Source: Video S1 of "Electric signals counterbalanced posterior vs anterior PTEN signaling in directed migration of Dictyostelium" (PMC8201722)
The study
The authors apply direct current electric fields to Dictyostelium cells of different genetic backgrounds and test what the phosphatase PTEN does in the cells' migration response.

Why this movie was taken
It is the wild-type (AX2) case, for comparison with pten-null and pten-rescue cells. Cells were starved and pulsed with cAMP for about 5 h before filming. Upper panel: transmitted-light time-lapse with no fluorescent marker; the field runs from + (anode, left) to − (cathode, right), as the printed arrow shows. Red numbers, dots and lines mark individual tracked cells and their paths. Lower panel: composite plot of cell paths, each started at the origin, with axes in unspecified 'units'; black dots mark current positions. The matching figure used 10 V/cm, but the movie's own caption gives no voltage. The methods state 20 s per frame and the figure tracks cover 15 min; 30 frames do not fit both, so the timing is unsure. No clock or scale bar is visible.

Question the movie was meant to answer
How do wild-type cells move in an applied electric field, and do their paths have any preferred direction?

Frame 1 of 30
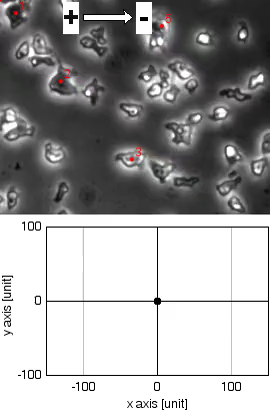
These are wild-type Dictyostelium amoebae, starved and pulsed with cAMP for about 5 h, a treatment known to bring cells toward aggregation competence and make them more motile and polarizable. Such a cell crawls by polymerizing actin into pseudopods at its front while myosin II contracts its rear. In chemotaxis studies, Ras and PI3K activity raises PIP3 at the front, and PTEN converts it back to PIP2 along the sides and rear, helping to confine protrusion. The experiment asks whether a field running from anode to cathode can bias this front–rear axis; these cells, with PTEN intact, set the baseline for the mutant. None of these molecules is labelled here, so only shape and movement can report on them.

At the start the population looks mixed and has no obvious common heading. Some cells are compact and bright, probably rounded and thick; others are darker and spread, with several pointed projections, as in cell 2, or elongated, like the slender cells near the cathode side. Several sit in loose groups, where contact or residual cAMP signalling could also influence steering. All paths still lie at the origin, so neither motility nor directional bias can be judged yet, and the frame cannot show how long the field has been on.

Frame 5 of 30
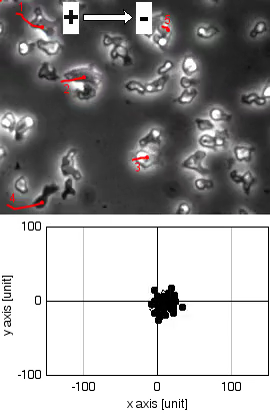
The wild-type cells are now crawling, and an early bias toward the cathode is emerging. Cells 1 to 4 have all advanced that way, at different speeds. Cells 1 and 4 first moved partly across the field and then turned along it, as if they were correcting their heading, while cell 5 has barely moved. In the pooled paths most cells lie on the cathode side of the origin, but the sideways spread is still about as large as the net advance and a few cells lag toward the anode.

Cells change outline from frame to frame, so they are probably still making pseudopods in several directions, with the field favouring those facing the cathode. In other Dictyostelium work, fields guide PIP3 and F-actin waves so that protrusion grows on the cathodal side (PMC8942472), and directionality needs RasG (PMC6679393); none of that can be seen here. Stage drift is unlikely, because debris on the substrate stays put while cells move unequally. The loose group of cells has partly dispersed, which argues against attraction within it dominating steering.

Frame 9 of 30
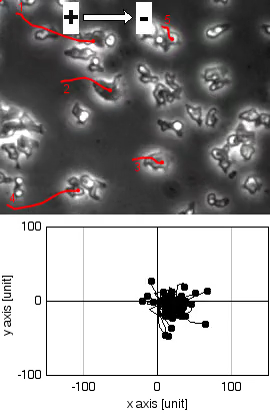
The wild-type population is strengthening its cathodal bias, though individual cells differ widely. Pooled endpoints have shifted further toward the cathode, with the leaders well ahead, while a few cells still lie anodal or have moved mainly across the field. Cell 1 advances at a steady pace; cell 5 again creeps mostly sideways, so being motile does not guarantee alignment.

Cell 2 shows how steering may work: its cathode-facing front split into two projections, the body followed one of them obliquely, and then the trailing end drew in, probably by myosin II contraction. This fits the field biasing which pseudopods survive rather than dictating each step. Any role of PTEN in restraining competing fronts remains unseen.

Cell 4 slowed after meeting neighbours, then moved on cathodally, so contact may impede a cell without erasing its heading. New clusters have also formed, so my earlier case against mutual attraction was too strong; adhesion or cAMP relay could still contribute to scatter.

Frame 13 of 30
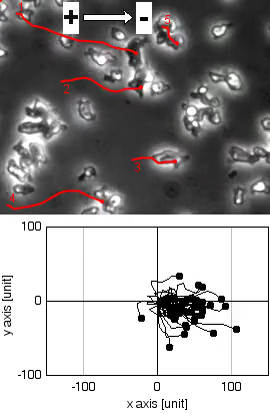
The wild-type cells are now sustaining their cathodal drift, and some off-course cells are correcting their paths. In the pooled tracks, one cell that began slightly anodal has turned and crossed well to the cathode side; the remaining clear anodal straggler has stopped retreating and moves mainly across the field. Cell 2, after its oblique step, has swung back along the field. Such turns suggest the cells keep sensing the field, probably by repeatedly rebalancing pseudopods, rather than following a heading set once at the start.

Body shape is a poor guide to heading: cell 1 stretches along the field, then across it beside its neighbours, yet its track continues cathodally. The loose anodal-side group also advances as its members rearrange, so contact does not abolish the bias. An isolated cell between that group and cell 2 remodels its outline with little net travel, which argues against fluid flow sweeping cells along and shows that protrusion alone does not guarantee migration.

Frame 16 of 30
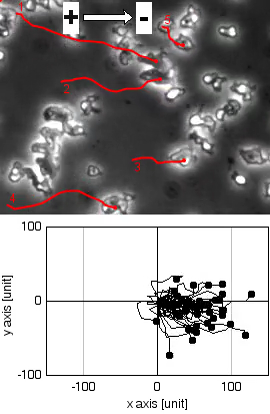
The wild-type cells are still re-steering toward the cathode, and the correction has now reached the last clear anodal straggler, which has turned and come almost back level with its start. Cell 5 also bends from its sideways path slightly along the field. Cells 1 and 2, which lay across the field, are now stretched along it side by side while still advancing. Their front–rear axes have probably been rebuilt toward the cathode.

Control remains loose: one cell keeps moving straight across the field, a leading cell stalls and veers sideways, and cell 3 advances only slowly. The isolated cell ahead of the anode-side group now extends several projections with little cathodal gain, as expected if competing pseudopods cancel each other.

That group advances cathodally as a column lying across the field, and nearly catches the isolated cell. Several members lie flank to flank, unlike the head-to-tail streams typical of cAMP-guided aggregation, so relay is probably not its main guide, though adhesion may hold it together.

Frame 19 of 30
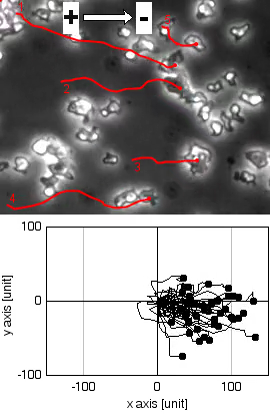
The last anodal straggler among the wild-type cells has crossed to the cathode side, so every visible pooled endpoint now lies cathodal of its start, and the cell that was moving straight across the field has turned sharply along it. Cell 5 has likewise swung cathodally. Such late turns support continued sensing of the field. One leader still slips sideways, so alignment remains probabilistic.

A small isolated cell between the anode-side group and cell 3 stretches across the field, tilts toward it, then shortens along it while advancing. This probably reflects a new front winning and the old ends contracting. The previously stalled multi-projection cell has resumed its cathodal advance, so its stall was temporary.

The anode-side column is breaking up as members move ahead separately, so adhesion holds it only loosely. Elsewhere contacts form: a slender neighbour comes in from the flank and settles against cell 3, and cell 2 veers obliquely into a chain of touching neighbours. These weaken my earlier case against cAMP relay; contact guidance is equally possible.

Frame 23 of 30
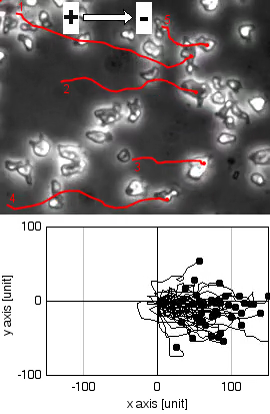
The wild-type cells keep gaining ground toward the cathode, but more slowly, and their steering has not locked in. All five numbered cells gain less per frame than in the previous interval. All pooled endpoints remain cathodal and the leaders reach the edge of the plot, yet the cell that had turned sharply along the field now bends back, slightly anodally, while another swings out obliquely, moving about as far sideways as along the field. Corrections can be undone, as expected if the field only biases a noisy competition among pseudopods.

Cell 1 parts from cell 2 and veers obliquely toward cell 5, so contact between neighbours did not fix a shared heading. Cell 2 stays broad, with a projection across the field, and advances slowly. Cell 3 nearly stalls while pressed against the neighbour that joined it: two bodies lie flank to flank, then merge into one compact bright mass, probably by overlapping. Contact may be impeding its advance. Cell 4 pulls ahead of its neighbour.

Two cells trailing on the anode side of cells 2 and 3 briefly meet end to end while advancing, then the leader swings across the field and separates. Such a short contact is not stable streaming, though it does not exclude cAMP signalling.

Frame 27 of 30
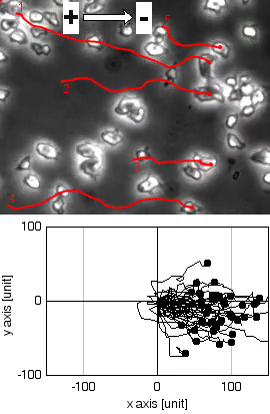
The wild-type cells keep drifting toward the cathode, and several recent deviations are being corrected again. In the pooled tracks, the cell that had bent anodally has turned back toward the cathode, and the oblique drifter has stopped moving outward and now runs slowly along the field. Cell 1 likewise bends back, though its body lies across the field. Cell 2 loses its sideways projection and stretches along the field, probably as its cathodal front outcompetes the other.

A small cell behind cell 1 alternates between spread and compact forms as it advances, consistent with repeated actin-driven extension and myosin-driven contraction. Cell 4 advances fastest of the numbered cells, somewhat obliquely.

Cell 3 creeps on, and the bright mass it shares with its neighbour begins to come apart into two bodies. Because a second cell was seen to join it earlier, this is probably separation after contact rather than division. The end-to-end pair that had separated rejoins and curls together while advancing, and a cathode-side group tightens. Adhesion or cAMP attraction thus probably acts alongside the field.

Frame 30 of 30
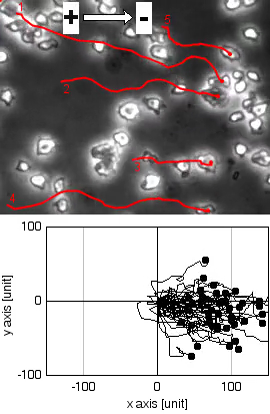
The wild-type cells end the movie still biased toward the cathode, with every visible pooled endpoint on that side and some tracks running off the plot. Individual steering remains loose. Cell 4 keeps advancing and cell 5 drifts obliquely, but cell 1 swings steeply across the field and meets cell 2, whose advance slows slightly, so contact or local attraction can probably override the bias briefly.

Cell 3 stalls and hooks slightly backward while its neighbour shifts a little toward the anode, leaving two clearly separate bodies. The two cells that had met have thus come apart again, so their contact, like others here, was temporary.

The curled pair parts, its leader moving cathodally, and the cathode-side group partly loosens, so the attraction I inferred from their tightening was at most transient.

Overall, the field probably biases continually remade fronts rather than fixing a heading. This provides the baseline for pten-null cells; the movie alone cannot show PTEN's role.

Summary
Wild-type Dictyostelium cells crawl by extending actin-driven pseudopods and retracting their rears, probably by myosin II contraction. In chemotaxis, PIP3 at the front and PTEN at the sides and rear help confine protrusion; neither is visible here. The movie spans roughly 10 min at 20 s per frame, or 15 min if it matches the figure tracks.

A cathodal bias was emerging by frame 5 (about 1–2 min). By frame 9 (3–4 min) most cells had advanced cathodally, although a few lay anodal and others had moved across the field. Wayward cells re-steered through frames 13–19 (4–9 min), and by frame 19 (6–9 min) all visible pooled endpoints were cathodal. Headings still wandered: some corrected cells veered off and turned back. From about frame 19 the advance slowed: cells 1 to 4 gained roughly a third to two-thirds less cathodal ground per frame than before, and cell 1 finally swung toward cell 2. Groups and pairs repeatedly formed and loosened without stable streaming; one cell settled against cell 3 and later parted from it. The field probably biases competition among continually remade fronts.

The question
Wild-type cells migrate preferentially toward the cathode, at unequal speeds and along meandering paths. The movie answers the directional question clearly. Pooled paths share one origin in frame 1, shift cathodally with a few anodal stragglers in frame 9, and have only cathodal visible endpoints from frame 19 to frame 30, when some tracks have run off the plot. Unequal, independently turning cells argue against stage drift or simple bulk flow.

It answers only partly whether the field causes the bias: no field-free period or reversal is shown, so a chemical gradient or weak flow-guided steering is not excluded. In the companion movies, marked with the same field direction, pten-null paths spread to all sides with over 40% of endpoint area still anodal near the end, while PTEN-rescued cells go cathodally. That makes bulk flow or drift less likely if chambers were matched, and suggests PTEN is needed for the bias, but this movie shows no PTEN acting.

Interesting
1. Anodal or sideways cells turned cathodally as late as frames 13–27, and some turned more than once. Cells may keep sampling the field rather than fixing a heading at the start. I am fairly confident of the turns, less of the mechanism. Reverse the field while imaging PIP3 and actin reporters.

2. Cells 1 to 4 slowed late on, pooled steps shortened too, and many cells look more compact and brighter by frame 30. In other work, wild-type speed and directedness rise within 10 min of field onset and then hold (PMC6679393), so the slowing is unexpected. It could reflect field stress, crowding or starvation-dependent cAMP signalling. Confidence is moderate for the slowing, low for the cause, because cell 5 was faster late than early and fast cells left the plot. Measure speed and spread area over longer runs, with and without the field, using medium exchange.

3. Pooled endpoints lean toward one flank of the field axis: slightly by frame 5, and about three-quarters of their plotted area by frame 13, with little growth after. The rescue movie shows almost no such lean. A tilted field, weak flow or a chemical gradient in this chamber could add a second bias. Confidence is moderate for the offset, low for the cause. Rotate the chamber, track beads and repeat under perfusion.

